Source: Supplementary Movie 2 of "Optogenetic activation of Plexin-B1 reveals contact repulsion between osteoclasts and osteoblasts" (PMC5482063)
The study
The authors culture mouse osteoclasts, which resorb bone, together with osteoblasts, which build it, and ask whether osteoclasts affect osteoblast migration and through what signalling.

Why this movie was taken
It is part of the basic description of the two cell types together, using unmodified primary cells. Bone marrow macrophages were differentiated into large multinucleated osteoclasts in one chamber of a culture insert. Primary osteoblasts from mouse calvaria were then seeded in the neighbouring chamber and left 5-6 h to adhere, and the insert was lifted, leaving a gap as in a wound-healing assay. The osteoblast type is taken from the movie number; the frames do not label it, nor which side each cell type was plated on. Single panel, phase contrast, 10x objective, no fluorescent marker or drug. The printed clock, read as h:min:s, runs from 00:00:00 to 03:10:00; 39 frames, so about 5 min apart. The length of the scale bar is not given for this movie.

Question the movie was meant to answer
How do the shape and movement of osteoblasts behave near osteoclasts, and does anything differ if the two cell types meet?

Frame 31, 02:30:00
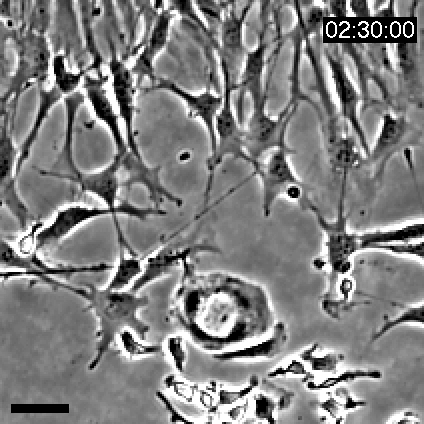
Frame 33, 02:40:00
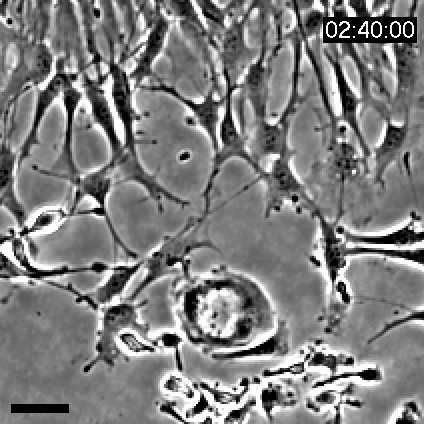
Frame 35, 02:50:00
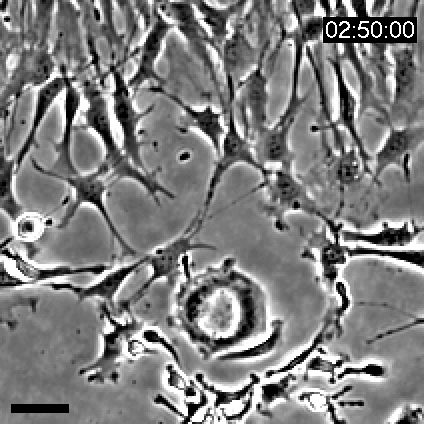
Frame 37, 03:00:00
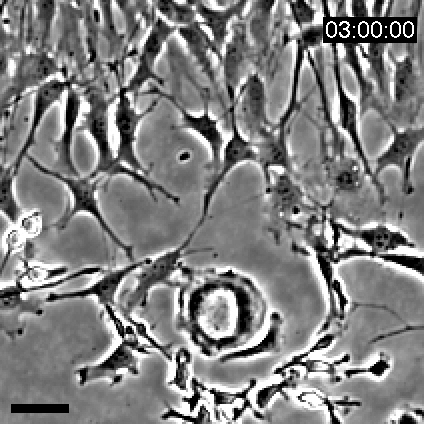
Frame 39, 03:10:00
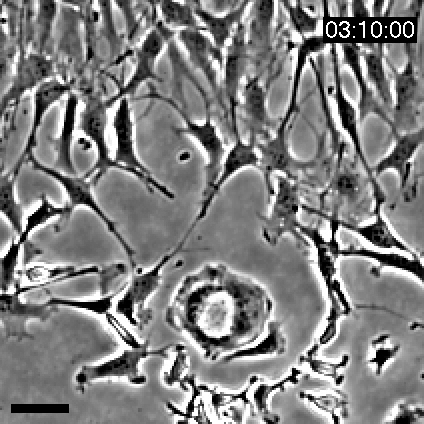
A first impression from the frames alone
The osteoclast's edge advances before the second osteoblast releases and leaves. Seen: lobes appear on this edge from about 160 min and it is widest at 175 min. The stalk shortens and bends at 175 min, is indistinct at 180 min, and the osteoblast contracts and moves away by 185-190 min. Inference: the osteoclast may actively displace the osteoblast, mechanically or by presenting more membrane-bound ligand such as Sema4D, instead of the osteoblast withdrawing on its own. The order is visible; causation is not.

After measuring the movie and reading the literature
Does an advancing osteoclast shove off an osteoblast?
In one event, a bone-eating cell pushed out lobes 10-20 minutes before a neighbouring bone-building cell let go, but the lobes were traced beside the attachment, the cell slid sideways rather than outward, and the paper already says that osteoclasts push osteoblasts away.

The causal claim rests on one event, and the decisive test, lag over many pairs, cannot be run here. Two osteoblasts meet the same osteoclast. The first collapses and turns aside early. The second stays joined by a dark stalk for about two hours, then leaves. The finding is that the osteoclast edge advances just before and perhaps displaces it.

The advance is real. Facing straight up, the edge falls from 50.0 px (frame 5) to 41.2 px (frame 29), then rises to 55.5 px at 175 min, about 12 um at an inferred scale, without drift. It is the only advance in that sector from frame 7 onward, which speaks against calling it routine ruffling. The osteoblast body is still until 165 min, begins to move at 170 min and is well away by 185 min. The edge therefore moves first, by 10-15 min, though the cell moves before the edge peaks.

The geometry does not favour a push. The traced lobes lie beside the stalk, and the side nearest the body shows no sustained advance; the edge directly under the stalk could not be traced. The cell moves left and down around the osteoclast at nearly constant distance. Stalk shortening and lamella thinning began before the advance.

The other contact in this movie is a counter-example: the first osteoblast collapsed while the edge was receding. In two of two Plexin-B1 knockout movies, osteoclast lobes touching or overlapping the cells did not drive them off. In the other direction, Movie 1 shows osteoclast advances with osteoblasts shifting outward.

I favour release by contact repulsion or tension in the osteoblast chain, at only about 55%. The two-hour contact is far longer than the paper's mean of about 6 min, so simple repulsion does not explain the delay. Pushing, renewed Sema4D signalling and the reverse order of cause, a slackening tether freeing the osteoclast edge, all remain open.

The paper already states that osteoclasts push osteoblasts away, citing earlier reports and Movie 1, and that repulsion needs Plexin-B1. Its figure from this scene ends before the late event. What is left is the timing of one release, with cause untested.

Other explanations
A. Mechanical displacement by the advancing edge (about 15%). For: order; advance unique in its sector; in Movie 1 the edge advances repeatedly and osteoblasts shift outward without following back (rises of at least 10 px in 12-25 of 54 windows at 7 of 7 angles, a check, a coarse boundary trace that includes initial spreading). Against: traced advance is beside the contact; sideways motion; prior stalk shortening.
B. Advance presents more membrane Sema4D, renewing Plexin-B1 repulsion (about 15%). For: order; a new lobe could explain late release after 2 h; BMMs, with undetectable Sema4D, do not induce collapse, and knockouts stay. Against: no marker; no visible rise of contact at the stalk. Not excluded.
C. Slackening or release of the tether lets the osteoclast edge spread, reverse causation (about 15%). For: stalk shortening and lamella thinning come first; the edge recedes during tethering and recovers around release. Against: stalk and body remain attached while the edge rises.
D. Drift, focus or halo artefact: rejected; stable field and discrete lobes.
The stalk's owner (osteoblast, osteoclast or a thin third cell) is unknown.

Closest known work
Nearest: PMC5482063 (source, opened). Same cells and movie; states that osteoclasts push osteoblasts away and repel them by Sema4D/Plexin-B1 CIL. Left as new: only the timing of one late release after osteoclast edge advance, n = 1.
PMC5775424 (opened, passages): intravital mouse imaging; the cells keep about 10 um apart and osteoclasts in contact make active projections. No edge-timed release in the passages read.
PMC6589087 (opened, passages): fibrosarcoma cells repelled by epithelial cells through Eph/ERK; different cells.
PMC12266958 (opened, passages): human osteoclast/osteoblast time-lapse on bone; no pushing in the passages read.
PMC5482982, PMC6018527, PMC5550979: seen in searches only. Source refs 4 and 30, for earlier pushing, were not read.

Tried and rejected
Edge tracing in the stalk sector (115-135 deg) failed because cells overlap; not used. Base-rate test rejected 'routine fluctuation' for the facing sector; sectors 20-50 and 176-205 deg show jumps of 7-26 px, but these are contaminated by neighbouring cells and cannot serve as a base rate. Drift and repeats rejected. The long-axis kymograph was too blurred for timing; f28 and f39 body masks are unreliable. No lag statistic for Movies 3, 5, 6, 7: too few isolated pairs. Literature searches returned no edge-timed osteoblast release.

